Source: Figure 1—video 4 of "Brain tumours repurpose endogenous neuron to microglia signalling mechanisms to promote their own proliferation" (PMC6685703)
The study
The authors make some neural cells in the brain of living zebrafish larvae overexpress human AKT1, as a model of early, pre-neoplastic brain tumour cells, and study how microglia behave around these cells, what signals are involved, and whether it matters for the AKT1 cells.

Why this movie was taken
It is part of the basic description of microglia near AKT1-expressing cells; this one is a close view of isolated AKT1 cells. Larvae are anaesthetised and mounted in agarose. Green is EGFP under the mpeg1 promoter, which labels all macrophages including microglia. Red is tagRFP, expressed together with AKT1 under the neural beta tubulin (NBT) promoter. Single panel, spinning disk confocal, 20x objective, one image every 2 min for about 3 h. The clock at lower right reads h:mm:ss, with a colour bar for elapsed time. Scale bar 10 µm. The matching figure shows larvae at 5 days post-fertilisation; the age is not stated for the movie itself.

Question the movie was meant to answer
How do microglia and an AKT1-expressing cell behave relative to each other over about three hours?

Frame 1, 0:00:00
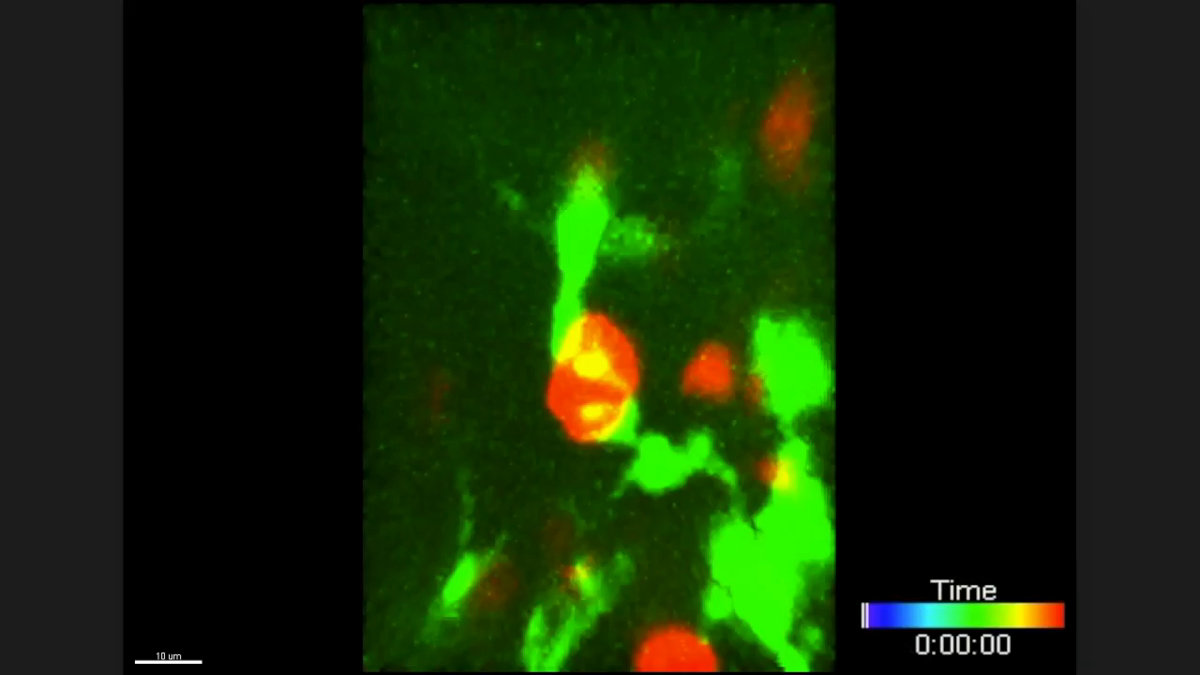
Microglia, the brain's resident macrophages, normally survey the larval brain by extending and retracting processes, and they engulf dying cells and debris. Here they share the tissue with neural cells driven to overexpress AKT1, a kinase that promotes survival and growth and is used to model the earliest tumour cells. mpeg1-driven EGFP fills the microglia and any other macrophages, while tagRFP marks cells expressing AKT1. The movie asks whether a microglial contact is a passing inspection, a lasting association or the start of engulfment.

At the start, the central AKT1 cell is already in contact with microglia. A thick process from an elongated microglial cell reaches one end, and a second microglial cell with a lobed body and short branches touches the opposite side. The AKT1 cell, roughly 13 by 19 µm, is rounded and has a continuous outline, with no obvious fragmentation; a seam across it leaves open whether this is one cell or two pressed together. EGFP overlaps tagRFP in patches and a band along its edge, probably microglial processes spread over its surface, although overlap in depth could look the same. Nearby, a large mass of EGFP-positive cells, probably several amoeboid microglia, lies beside smaller tagRFP-positive bodies. One frame cannot show how long these contacts have existed.

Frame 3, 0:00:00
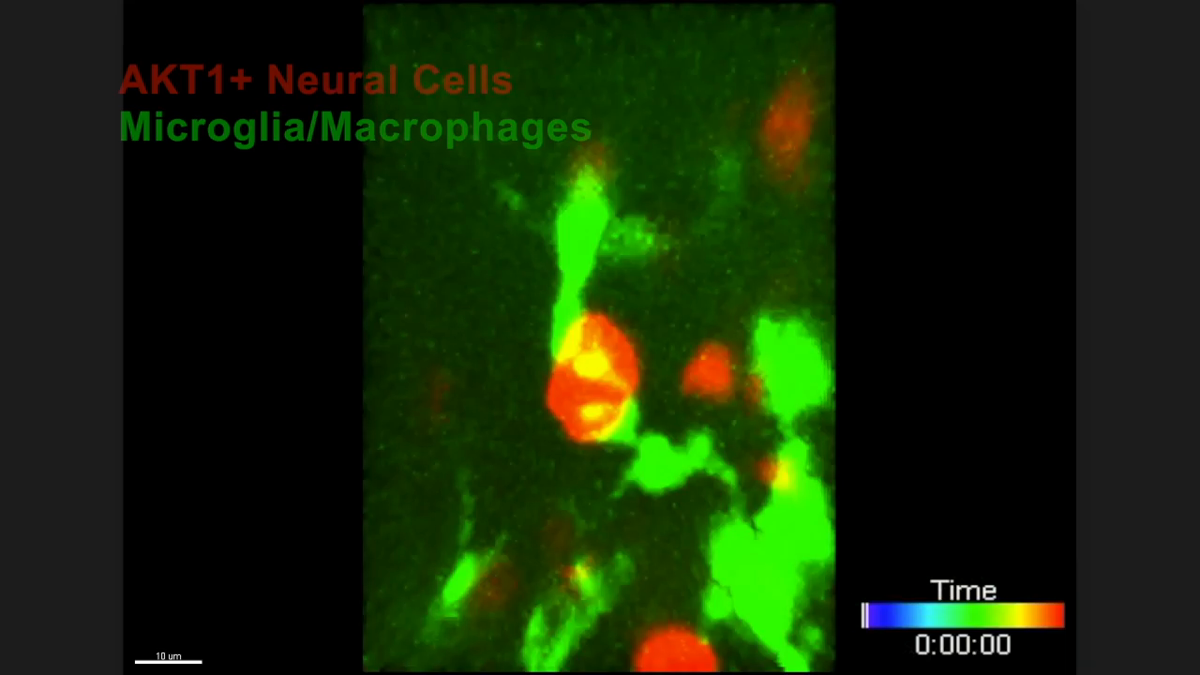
The microglia and the AKT1 cell have not changed, because no biological time has passed: the clock still reads 0:00:00, and this is the same starting moment held while the labels fade in. Both microglia keep the same contacts on opposite sides of the AKT1 cell, and the overlap of EGFP and tagRFP sits in the same places. This stillness therefore says nothing about whether the contacts are stable. The labels confirm the identities already given, including that the mpeg1 reporter marks macrophages in general and cannot by itself separate microglia from other macrophages. The test comes once the clock runs: surveying processes usually extend and retract within minutes, so at one image every 2 min a passing inspection should break contact within a few images, while a lasting association should persist through many.

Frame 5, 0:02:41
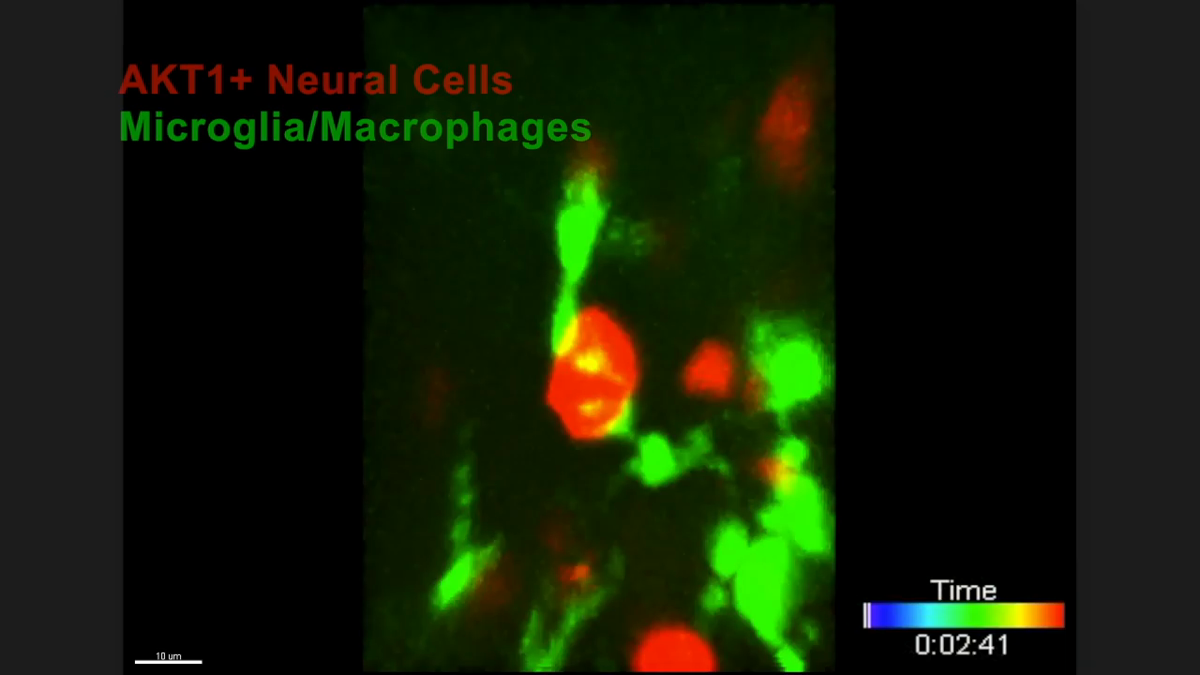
Both microglia keep hold of the AKT1 cell through the first 2 min 41 s, so neither contact has broken yet, though this is only about one imaging interval and too short to rule out a passing inspection. The process from the elongated microglial cell still presses on the same end, and a wedge of EGFP still caps the opposite side, joined only faintly to the lobed microglial body. The AKT1 cell keeps its size, its smooth outline and its seam, with no sign of fragmentation or engulfment.

The microglia look thinner and their fine branches fainter, but EGFP and its background dropped together across the whole field, so this is probably a brightness change rather than retraction. The weaker overlap on the AKT1 cell has the same explanation; its patches have not moved. With less saturation, the large EGFP mass separates into several rounded bodies, which supports the earlier reading of clustered amoeboid cells.

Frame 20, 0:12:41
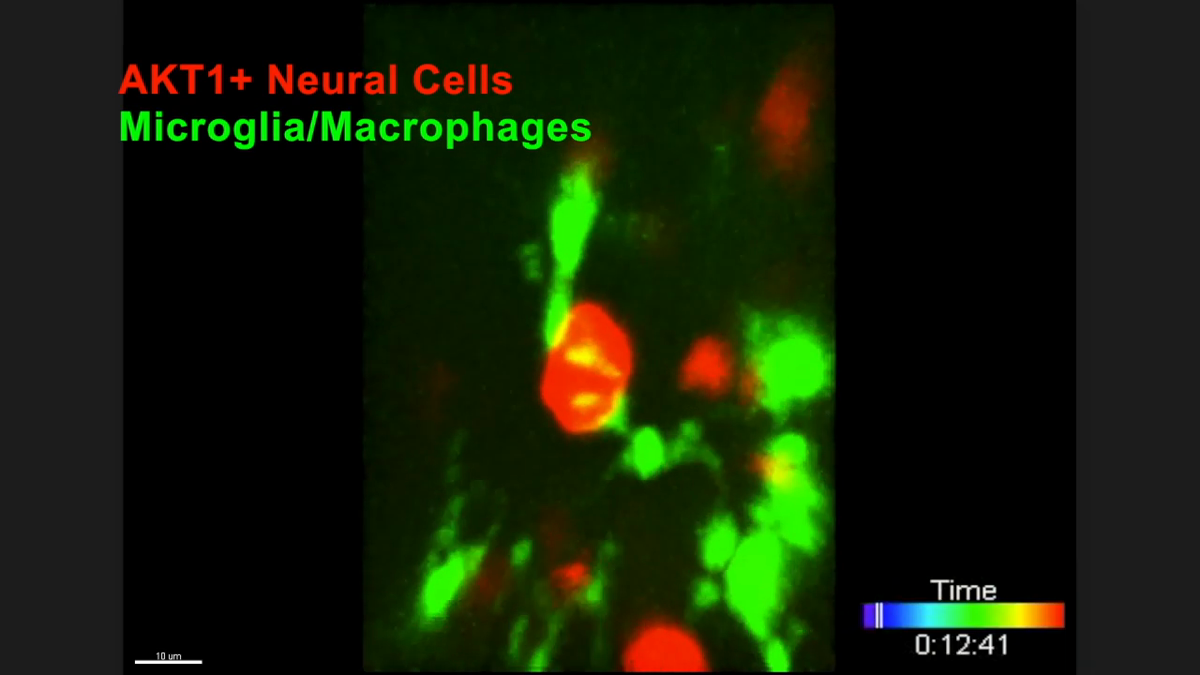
The microglia are holding the AKT1 cell while remodelling other branches, which favours a sustained association over a passing inspection. Both contacts survive every image of these 10 min: the elongated cell's process stays against one end, and the EGFP wedge still caps the opposite side, with a thin bridge to the lobed body. The shared small displacement of all cells is drift, not migration.

Surveillance continues away from these contacts. A small EGFP-positive patch appears beside the elongated microglial cell from about 0:08:41 and sharpens, probably a new branch tip or a process entering focus, while faint signal on its other side fades. The lobed body becomes more compact, and the microglial cell farther off gains short branches as its long process fades. Local adhesion or signalling could stabilise the contacts, but neither is visible here. The AKT1 cell stays intact and is not being visibly engulfed. Its overlap patches barely move, consistent with anchored processes but also with overlap in depth or bleed-through.

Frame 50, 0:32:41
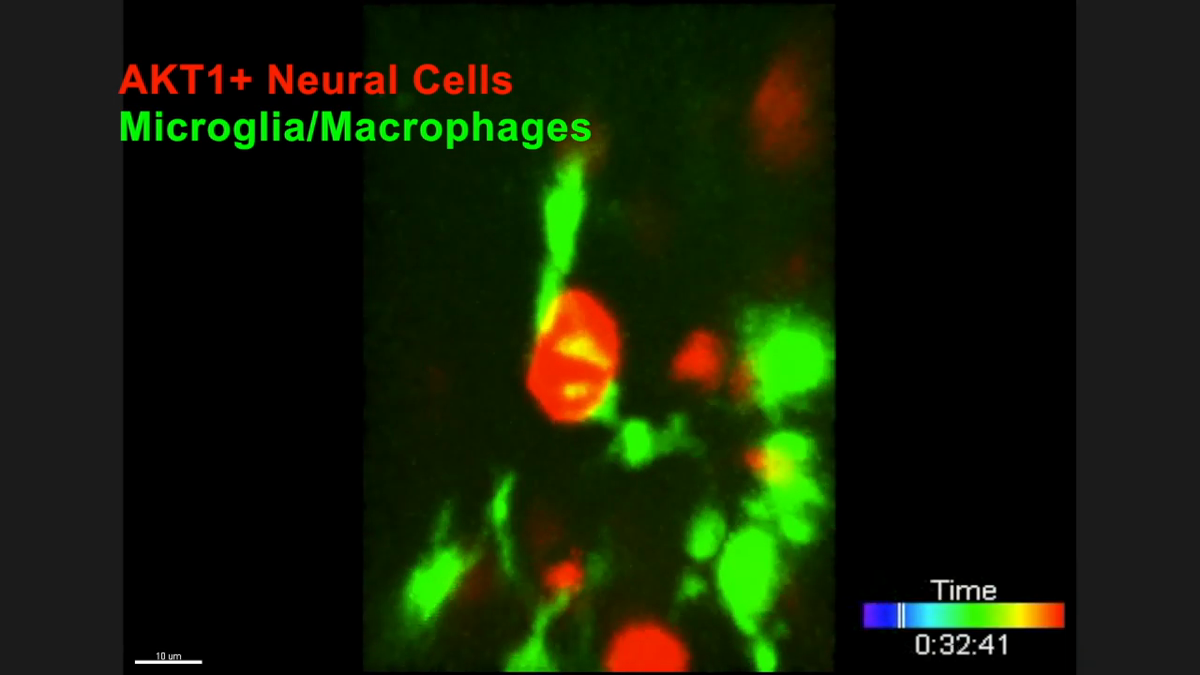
The microglia now look committed to the AKT1 cell: both contacts have lasted over 30 min, while branches elsewhere turn over within minutes. That contrast weakens the passing-inspection reading and suggests these two contacts are selectively stabilised, although the adhesion or signal involved is not visible. The EGFP wedge and overlap patches keep their places on the AKT1 cell, which shows no engulfment or fragmentation.

The small EGFP patch beside the elongated microglial cell is gone by about 0:18:41, so it was transient. Farther off, another microglial cell's thin process reaches its greatest length around 0:18:41, then shortens by roughly 15 µm. From 0:24:41 a neighbouring process lengthens by about 10 µm in 8 min, fastest in the first four. Actin-driven extension probably explains this, though movement into focus could contribute. Its tip points roughly toward the AKT1 cell but remains about 10 µm short, so attraction is not established.

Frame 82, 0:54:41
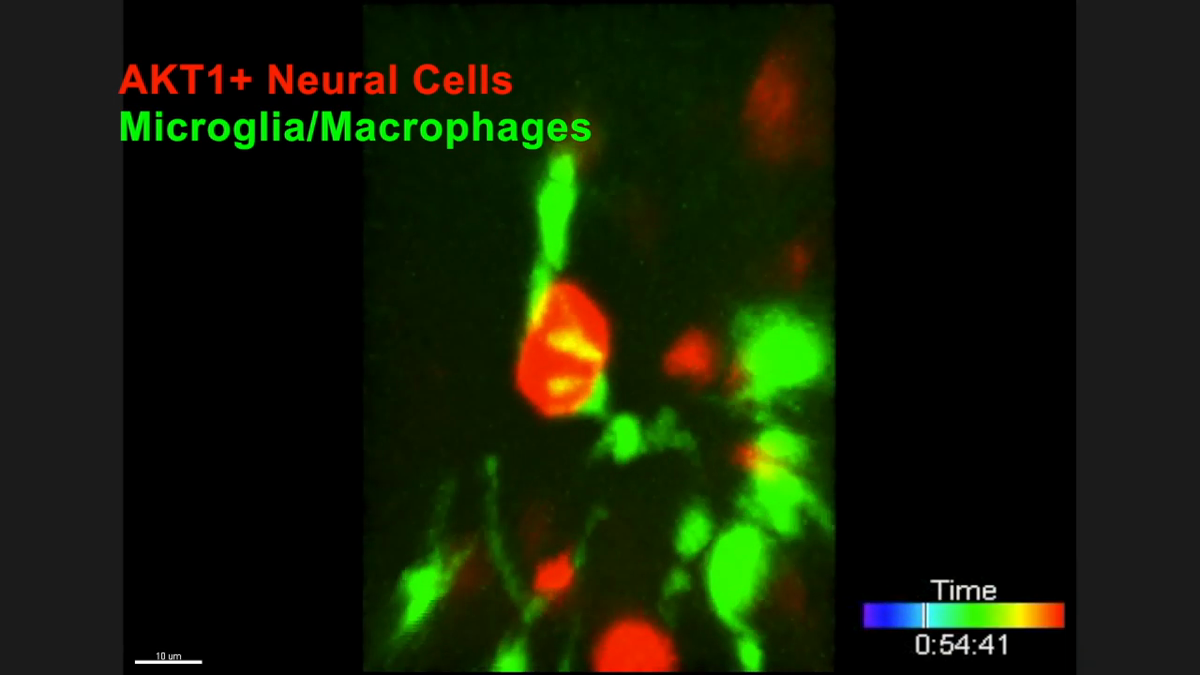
The microglia keep both holds on the AKT1 cell for nearly 55 min, so a lasting association is now the better reading, and duration alone has not turned it into engulfment. The elongated cell's process and the EGFP wedge keep their places, while the AKT1 cell stays whole with its overlap patches unmoved.

Branches away from the AKT1 cell keep remodelling. The process that had lengthened toward it loses its thick, bright shaft, briefly broadens near its tip around 0:40:41, then becomes thin and beaded by 0:42:41 and a fine continuous thread by 0:54:41. It advances little and still ends about 10 µm short, which weakens attraction as an explanation. The thread now traces down toward a microglial cell beside a small tagRFP-positive body. A second fine branch becomes clear on that body's other side by 0:42:41, then dims and returns. This resembles surveillance, probably driven by actin turnover, although movement through focus could contribute.

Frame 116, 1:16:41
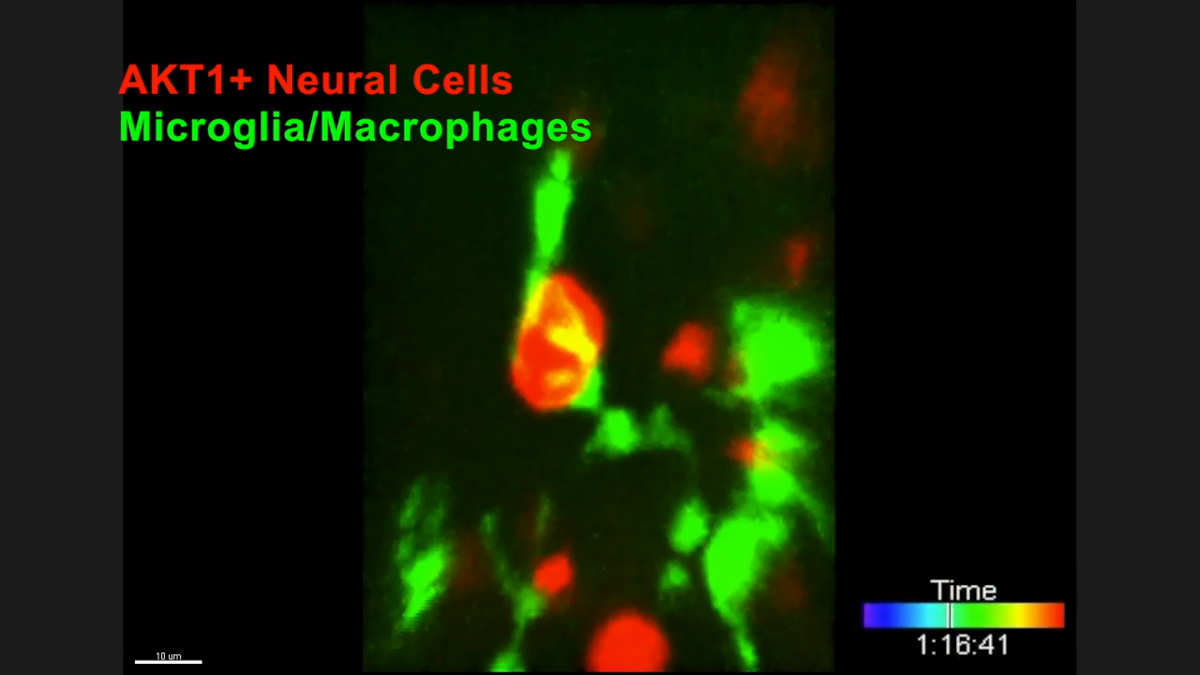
The microglia are probably spreading over more of the AKT1 cell while keeping both holds, so the association is lasting but not static. Until about 1:00:41 the overlap patches barely differ, and EGFP covers about a third of the AKT1 cell. From 1:04:41 the central band thickens along one edge and fuses with the wedge, and by 1:10:41 coverage reaches about half. The band's strong link is to the wedge, so the second microglial cell is the likelier source, although EGFP also strengthens below the elongated cell's process and joins the band more weakly. By 1:16:41 the join to the wedge has narrowed, while the other lobe has changed much less. Such uneven growth argues against constant bleed-through and fits actin-driven spreading, though microglial movement in depth remains possible. The AKT1 cell keeps its outline, so this wider coverage is not yet visible engulfment.

Elsewhere, the thread pointing toward the AKT1 cell fades, reappears, and ends roughly 9 µm farther back, further weakening attraction. Its neighbour shows a long branch at 1:08:41, replaced by several shorter ones by 1:16:41. A rounded EGFP-positive cell near the cluster broadens and extends a blunt protrusion toward it.

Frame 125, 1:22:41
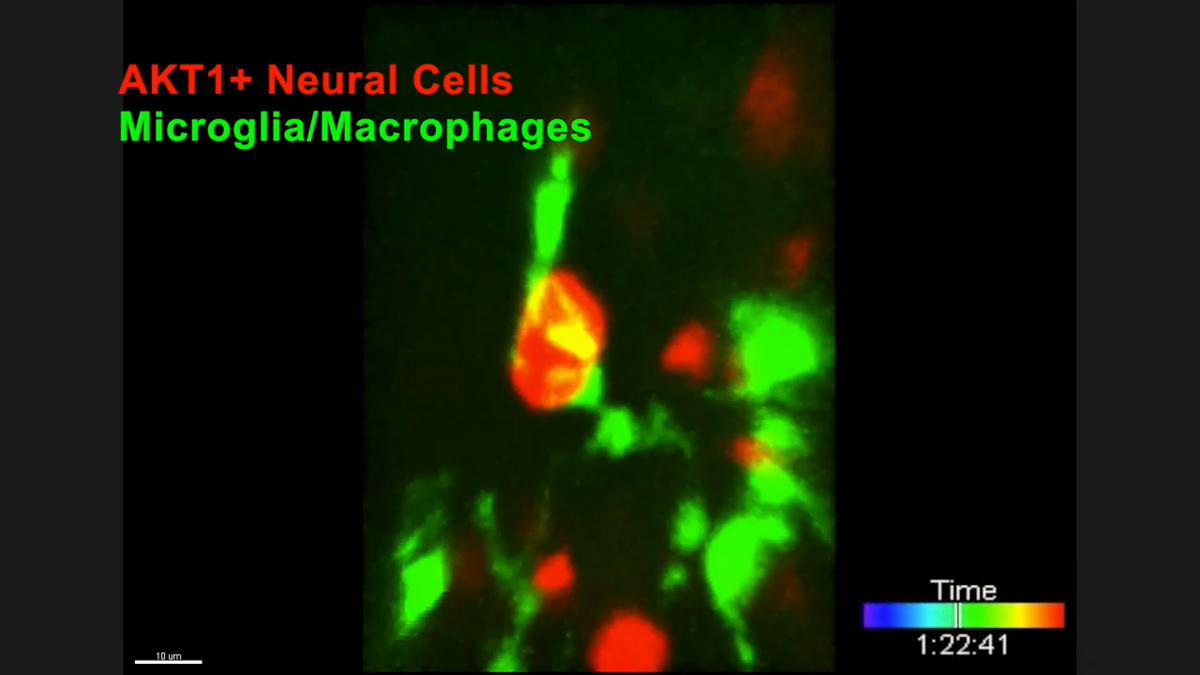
The microglia keep both holds on the AKT1 cell past 1 h 22 min, and one probably continues to spread where they already touch it. The central EGFP band on the AKT1 cell widens into a broad patch by 1:22:41, raising coverage from just under half to about 55% of the cell, while its join to the wedge stays narrow. Local growth during stable contact fits a flattening, actin-driven lamella, though movement in depth could contribute, and the patch now touches EGFP from both microglia, so its owner is uncertain. The AKT1 cell keeps its size and outline, so there is still no visible engulfment.

Nearby surveillance stays fast. The microglial cell beside the small tagRFP-positive body has two branches, and the one nearer that body reaches about 7 µm farther by 1:18:41, then dims. Its partner, the thread that had drawn back earlier, loses its shaft at 1:18:41 while an isolated tip remains, then reappears along nearly the same path by 1:22:41. That pattern suggests movement through focus more than retraction and regrowth, so the partner's earlier shortening may also owe something to focus. A more distant microglial cell gathers its streaky body into a compact, angular one by 1:20:41.

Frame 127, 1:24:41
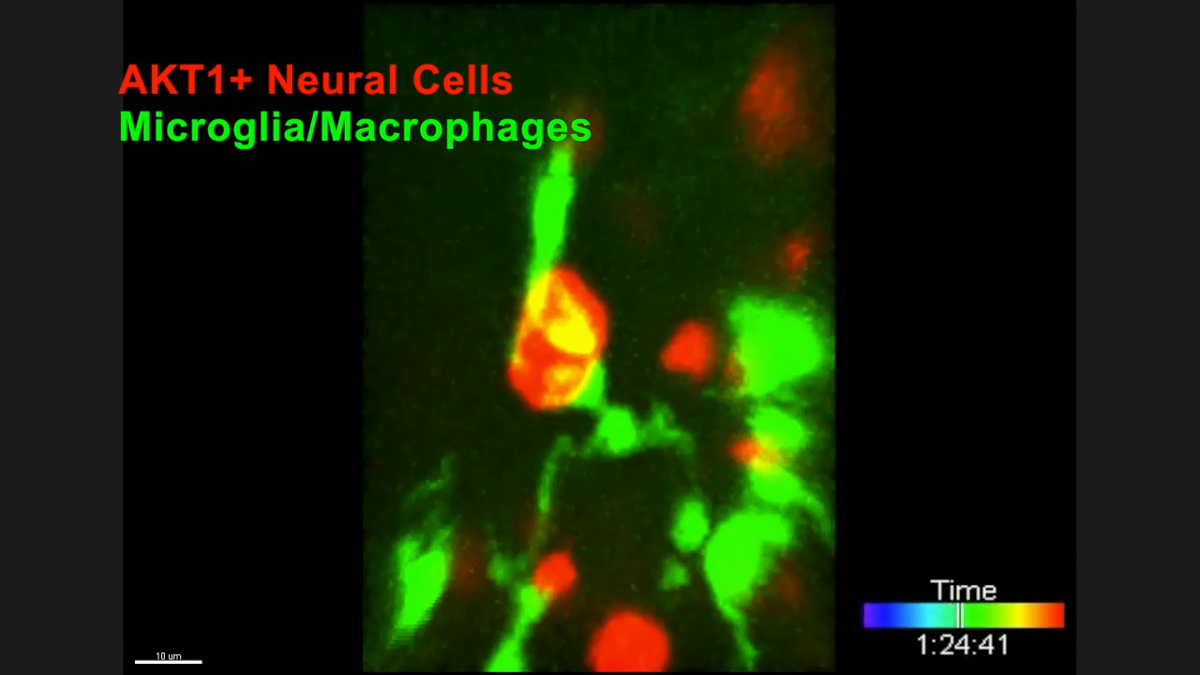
A microglial cell beside the small tagRFP-positive body now favours one branch over its partner. Its thin thread becomes continuous for about 20 µm and hooks toward the lobed microglial cell, meeting or nearly meeting that cell's side arm, while the partner branch loses roughly its outer 10 µm and leaves a stub. EGFP is about a fifth brighter across the field in this image, so the loss is not dimming, whereas part of the thread's gain could be brightness. This could be actin-driven redistribution between branches, but a faint trace already marked the thread's path at 1:22:41, so filling or movement into focus probably contributes. The thread bends toward the other microglial cell yet ends only about 5 µm from the AKT1 cell, so either could be its target.

On the AKT1 cell, both holds persist. The broad EGFP patch looks thicker, but after allowing for the brighter image its coverage is unchanged at a little over half of the cell, so further spreading is not shown. Its join to the wedge has thinned even in this brighter image, while its join to the strip from the elongated cell is now at least as strong. The AKT1 cell remains intact, with no visible engulfment.

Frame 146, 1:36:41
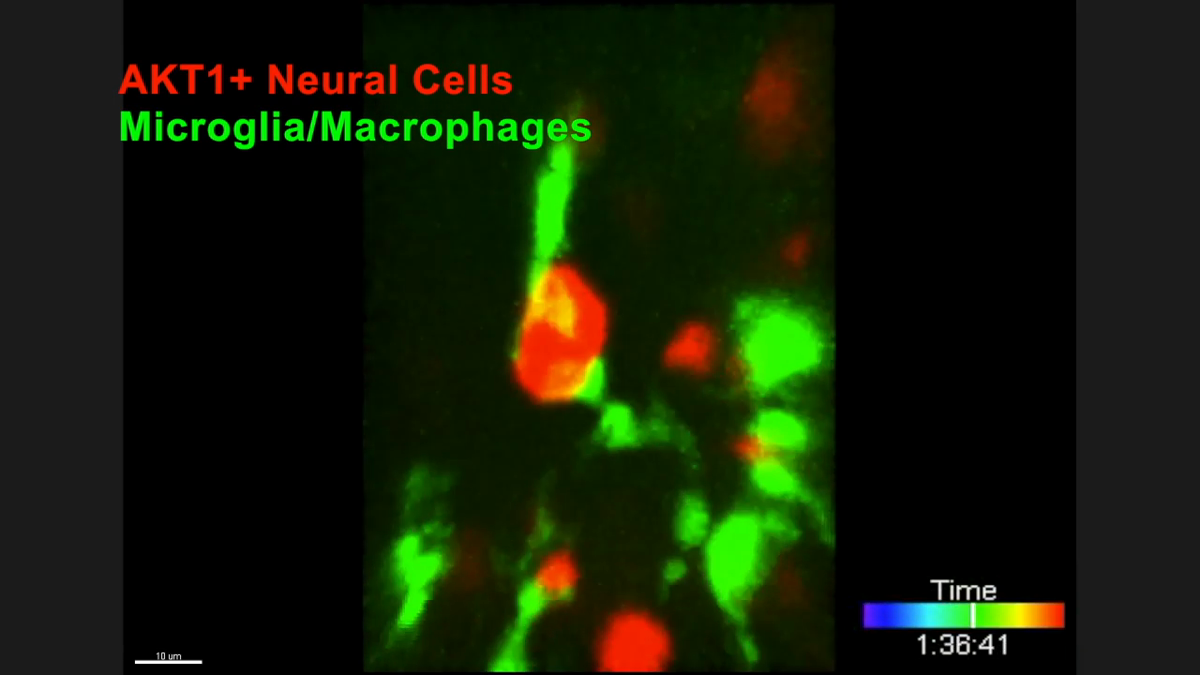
A third microglial cell, beside the small tagRFP-positive body, appears to make a brief inspection of the AKT1 cell. By 1:26:41 a short segment in line with its thread touches the AKT1 cell's lower edge, and by 1:28:41 the straightened thread runs up to it. Contact or near-contact lasts about 4 min: by 1:30:41 the segment is nearly separated from the shaft, by 1:32:41 it is gone and the shaft ends about 7 µm short, and by 1:36:41 only a faint stub remains. The segment disappears while the field is still bright, so dimming does not explain it; retraction could, but the break behind the tip also fits movement out of focus. EGFP also begins overlapping the small body's edge from 1:28:41, possibly a new contact.

The two original holds persist, but the broad EGFP patch on the AKT1 cell parts from the wedge by about 1:26:41 to 1:28:41, then narrows steadily from that side while staying joined to the elongated cell's process. After allowing for overall brightness, coverage falls from about 55% to 40% of the cell, which suggests a lamella withdrawing toward the elongated cell. Spreading therefore looks reversible rather than a progressive wrap, and the AKT1 cell remains intact.

